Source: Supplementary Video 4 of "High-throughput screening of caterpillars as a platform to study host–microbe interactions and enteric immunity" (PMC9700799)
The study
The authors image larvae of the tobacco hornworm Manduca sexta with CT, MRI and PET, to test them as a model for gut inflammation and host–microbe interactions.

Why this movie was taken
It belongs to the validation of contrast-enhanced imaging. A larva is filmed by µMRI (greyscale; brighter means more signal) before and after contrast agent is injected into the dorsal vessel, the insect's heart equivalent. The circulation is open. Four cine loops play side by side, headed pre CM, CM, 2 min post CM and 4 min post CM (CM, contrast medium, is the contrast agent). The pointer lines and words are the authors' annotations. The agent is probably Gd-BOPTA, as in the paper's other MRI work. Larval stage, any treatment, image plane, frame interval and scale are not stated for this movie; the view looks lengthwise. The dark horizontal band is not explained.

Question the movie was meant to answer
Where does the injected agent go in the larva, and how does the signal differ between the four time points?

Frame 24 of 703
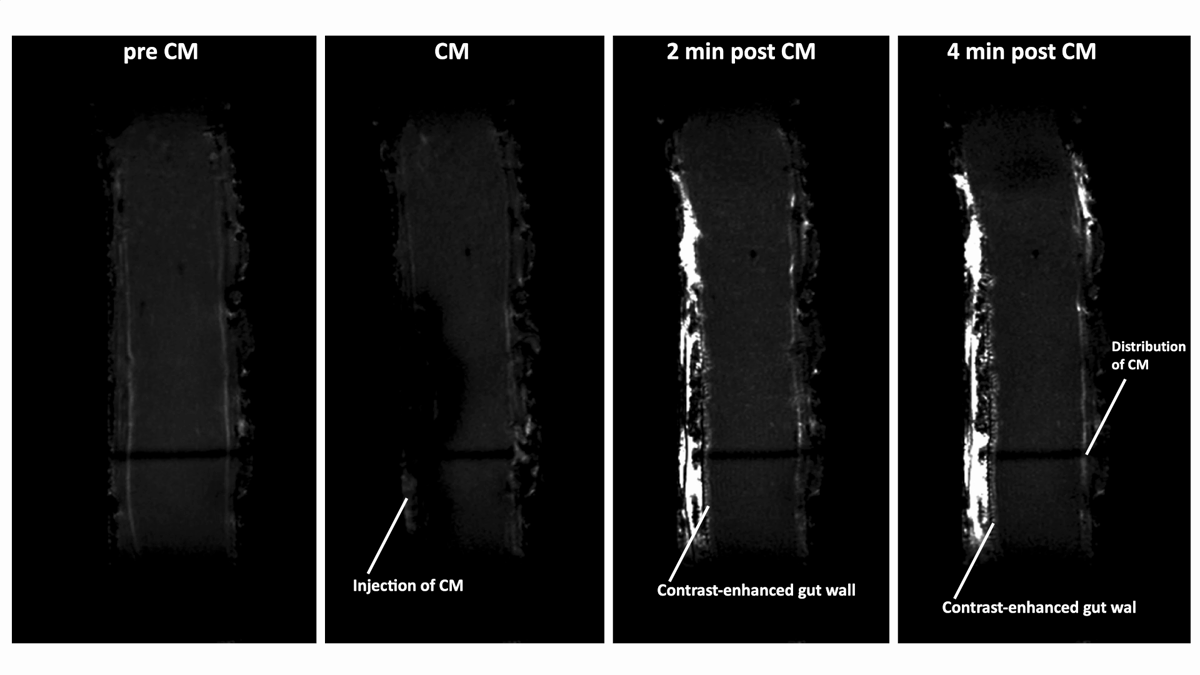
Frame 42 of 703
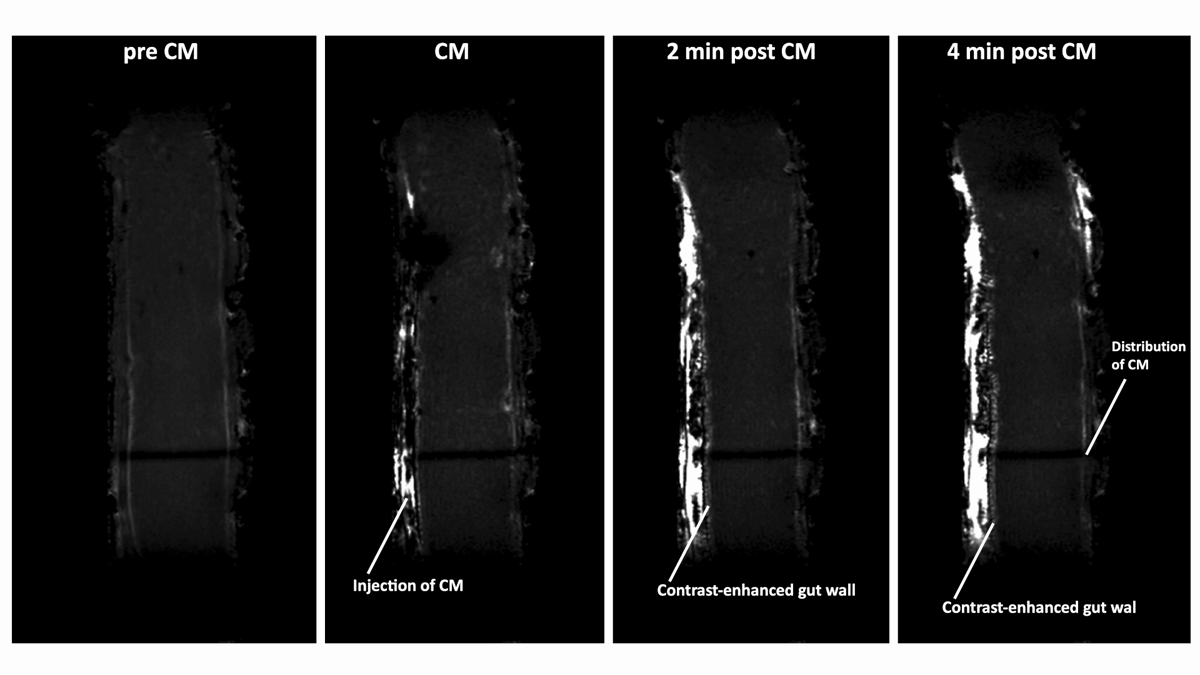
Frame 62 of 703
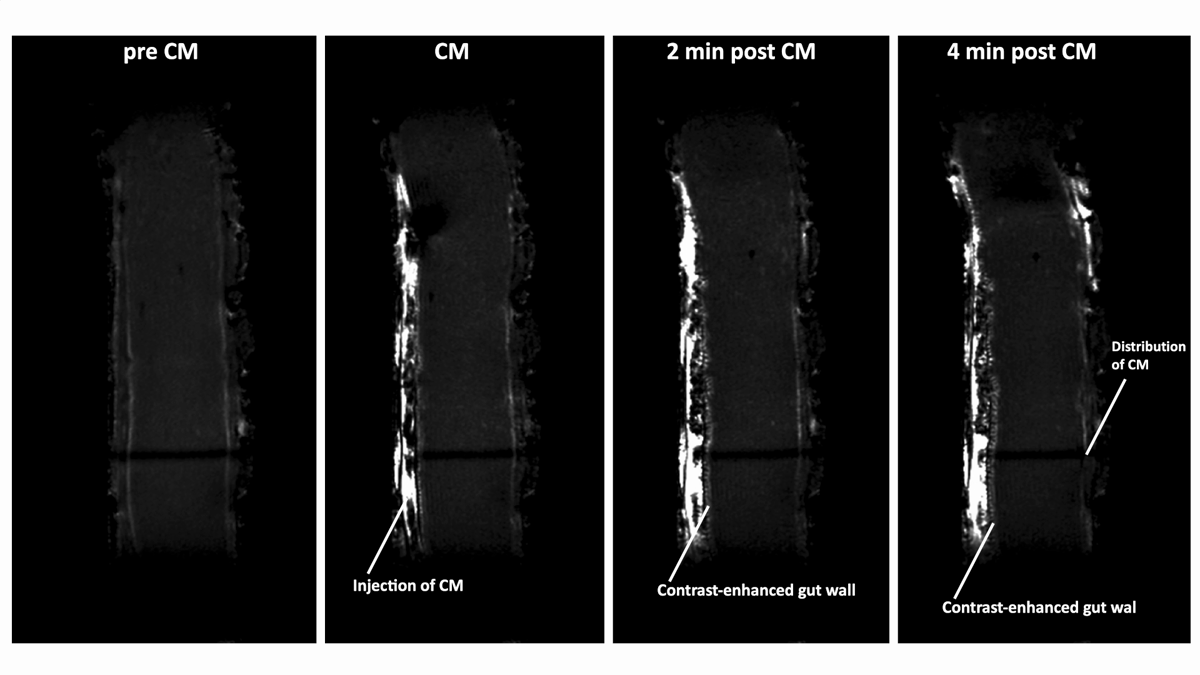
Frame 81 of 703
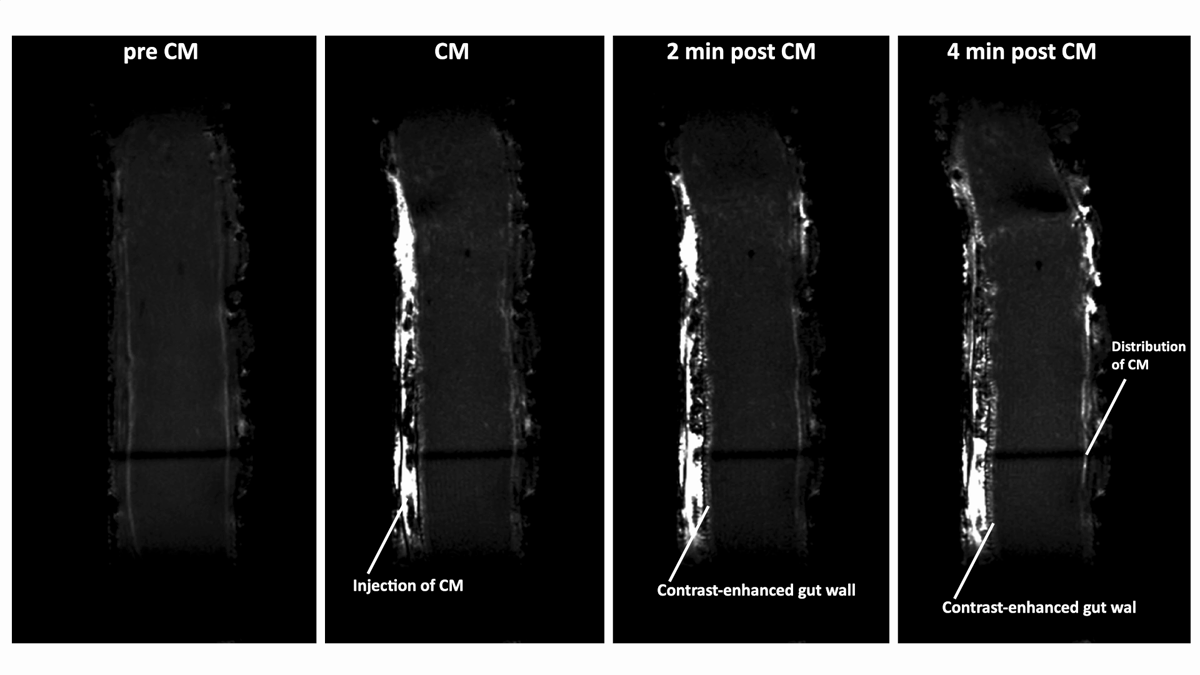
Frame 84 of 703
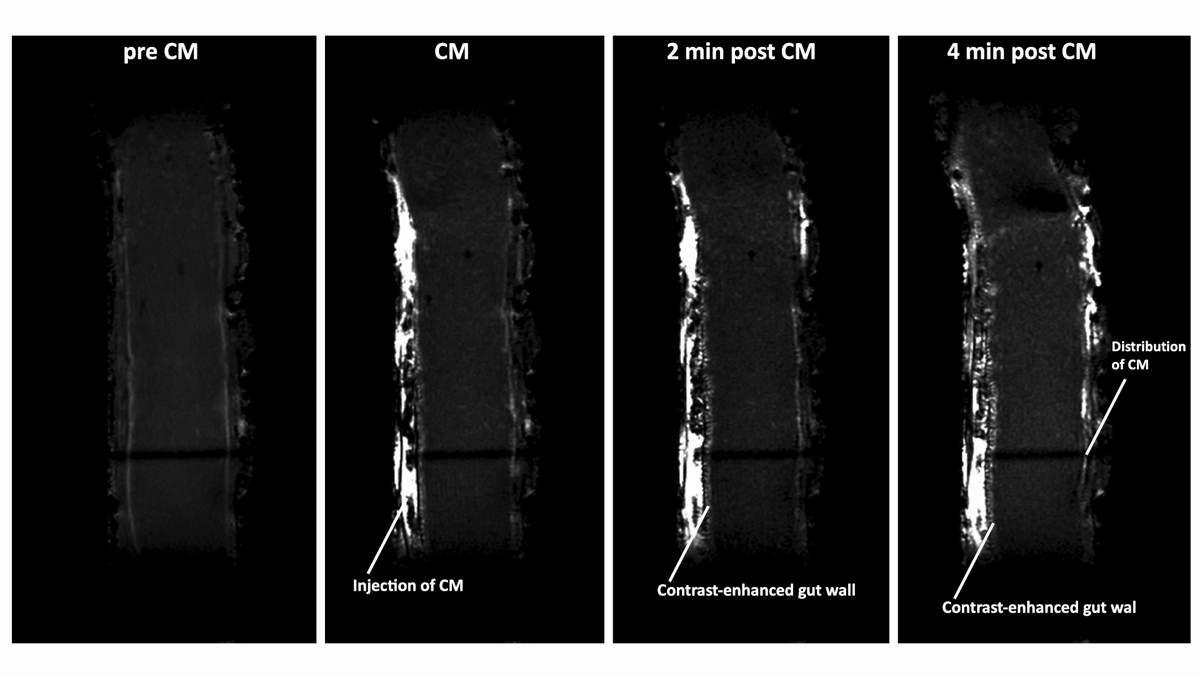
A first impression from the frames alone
A lobed signal void travels headward ahead of the agent, condenses to one spot, parks at the gut edge and then disappears. Seen: a large void covers the injected flank at frame 24, moves headward as rounded lobes (24-42; same images at 212-235), and shrinks to one rounded spot at the gut edge that stays while agent fills the flank beside it (58-73). It has nearly gone by 80-84. No bright rim shows ahead of it at first. Established: both gas (magnetic susceptibility) and very concentrated gadolinium suppress MRI signal. Inference: rounded edges, merging lobes, a long dwell and a quick loss fit injected air bubbles carried by hemolymph better than a diluting bolus. If so, the void is an accidental tracer of flow in the dorsal vessel or sinus, and possibly an embolus that distorts the delivery being measured.

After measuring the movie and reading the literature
Dark blot after injection: agent or gas?
In the one filmed injection, a large dark blot moves towards the caterpillar's head, shrinks and vanishes; a calculation suggests the concentrated contrast agent could itself cause most of it, but gas was not ruled out, least of all for the last spot.

The test that would settle this, a second echo time or a degassed injection, cannot be run on the movie. What follows is one event in one larva, with its cause inferred.

A caterpillar's heart is a tube along the back that drives blood towards the head. Agent is injected near its tail end, and the first images show a large black area where a bright one was intended.

Seen: the void covers about 9,900 px at frame 25, moves headward, and falls to about 1,800 px by 53-59 and 900-1,000 at 71-77, with three brief rises on the way. It then stays put for 10 distinct images and is gone from the gut edge at 81. That gut edge was normal before and after. A bright streak lies ahead of the void at frames 39-41, which the first reader did not report.

Inferred: the large void is more likely concentrated agent than gas. The supplement gives 0.1 ml of 0.2 M Gd-BOPTA at 9.4 T and a 1.77 ms echo. Phantoms of the same agent show signal rising and then falling with concentration. My model says this dose would blank 71-102 mm2, against 39-45 mm2 for the same volume of air; the void is about 100 mm2 at an inferred 0.1 mm per pixel.

Several results go against this. A simpler model gave 27-45 mm2, so agreement depends on assumed readout settings. A wider mask puts the void near 150 mm2. Between frames 25 and 41 the void loses about 7,450 px while bright flank gains about 360, so dark agent is not seen turning bright on the spot. Flank brightening in 10 of 11 row bands would also follow a bubble. I put the agent at about 65% for the large void.

The last spot is open. It stays black beside a bright flank; 3-11 ul of air gives roughly its size, but so does a small undiluted pocket. A dark anterior shadow deepens later without a visible new injection, which may be a bubble or foregut air; the authors mark air in gut and at the head end.

As a flow tracer it adds little. Video 3 already shows headward filling of the heart without visible agent, and in a vertical magnet gas could simply float.

The paper text, supplements and figures I opened do not mention the void. Early darkness in such a movie should not be read as absence of agent.

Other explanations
1. Gas explains the whole void (about 15%). For: rounded lobes, long dwell, fast loss; a cannula can hold air. Against: in the model 100 ul of air blanks only 39-45 mm2, so 100 mm2 needs more gas than the injected volume; area falls about tenfold, which gas could do only by leaving the 1 mm slice.
2. Mixed: agent makes the large void and a bubble the parked spot, or both contribute throughout (about 45% for the spot). For: air of radius 0.9-1.4 mm (3-11 ul) gives 5-13 mm2 against 9-18 mm2 measured; a dark anterior shadow deepens with no new injection visible (gut-strip ratio at y 170: 0.80 at p2 frame 25, 0.63 at p2 83, 0.37 at p4 25; y 190 falls to 0.24 by p4 57), which a diluting agent would not obviously do. Against: a 0.9 mm pocket at 100-200 mM Gd gives 10-20 mm2 equally well, and the shadow may be foregut air, which the authors mark at the head end in CT.
3. Gas already in the gut (about 5% for the spot). The authors mark gut air bubbles in other animals. Against: the place was normal before the void reached it.
4. Buoyancy rather than flow carries it. The magnet is vertical; whether the head was up is not stated, so this was not tested.
5. Display or splice artefact: excluded within a loop; the jump at 23-25 is the loop restart.

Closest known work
Nearest, PMC10126166 (opened): gadobenate, the same agent, in phantoms at 3 T; T1-weighted signal rises then falls with concentration through T2/T2*. Same proposed mechanism; static, up to 25 mM, no animal.
PMC2672055 (opened): air bubbles injected as hemolymph tracers in a grasshopper heart by x-ray; net headward transport, abdomen kept horizontal to separate flow from buoyancy. Same as the accidental-tracer idea; different insect, method and 10-150 um bubbles.
PMC3061581 (opened): MR microscopy of Manduca pupae; air sacs dark, hemolymph flow seen, no injected agent.
PMC9755096 and PMC12797109: titles and openings only, not opened.
What is left: one unlabelled instance, in one larva, of a moving void whose cause is untested.

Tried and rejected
- Simulation without slice and readout displacement gave 27-45 mm2 for 50-100 ul Gd, short of the observed void; displacement raised it to 71-102 mm2. Bandwidths (150, 400 Hz per px), readout axis and bolus shape were assumed.
- Void-bright anticorrelation (r = -0.82) is not kept as strong evidence: the two changes happen mostly at different times.
- A check's wider mask catches natively dark tissue; a check's window was used instead, which cuts off the lowest part of the void.
- Minimum-ratio measure for the p2/p4 shadow hit background; replaced by strip profiles.
- Two Video 3 heart traces failed on the white page and pointer line; masking fixed it.
- The injected loops are not single heart cycles: CM jumps 11.4 at restart against about 2.5 between frames. Frame interval not recovered.
- Searches for intravascular gas in MRI and larval gadolinium imaging found no matching case.

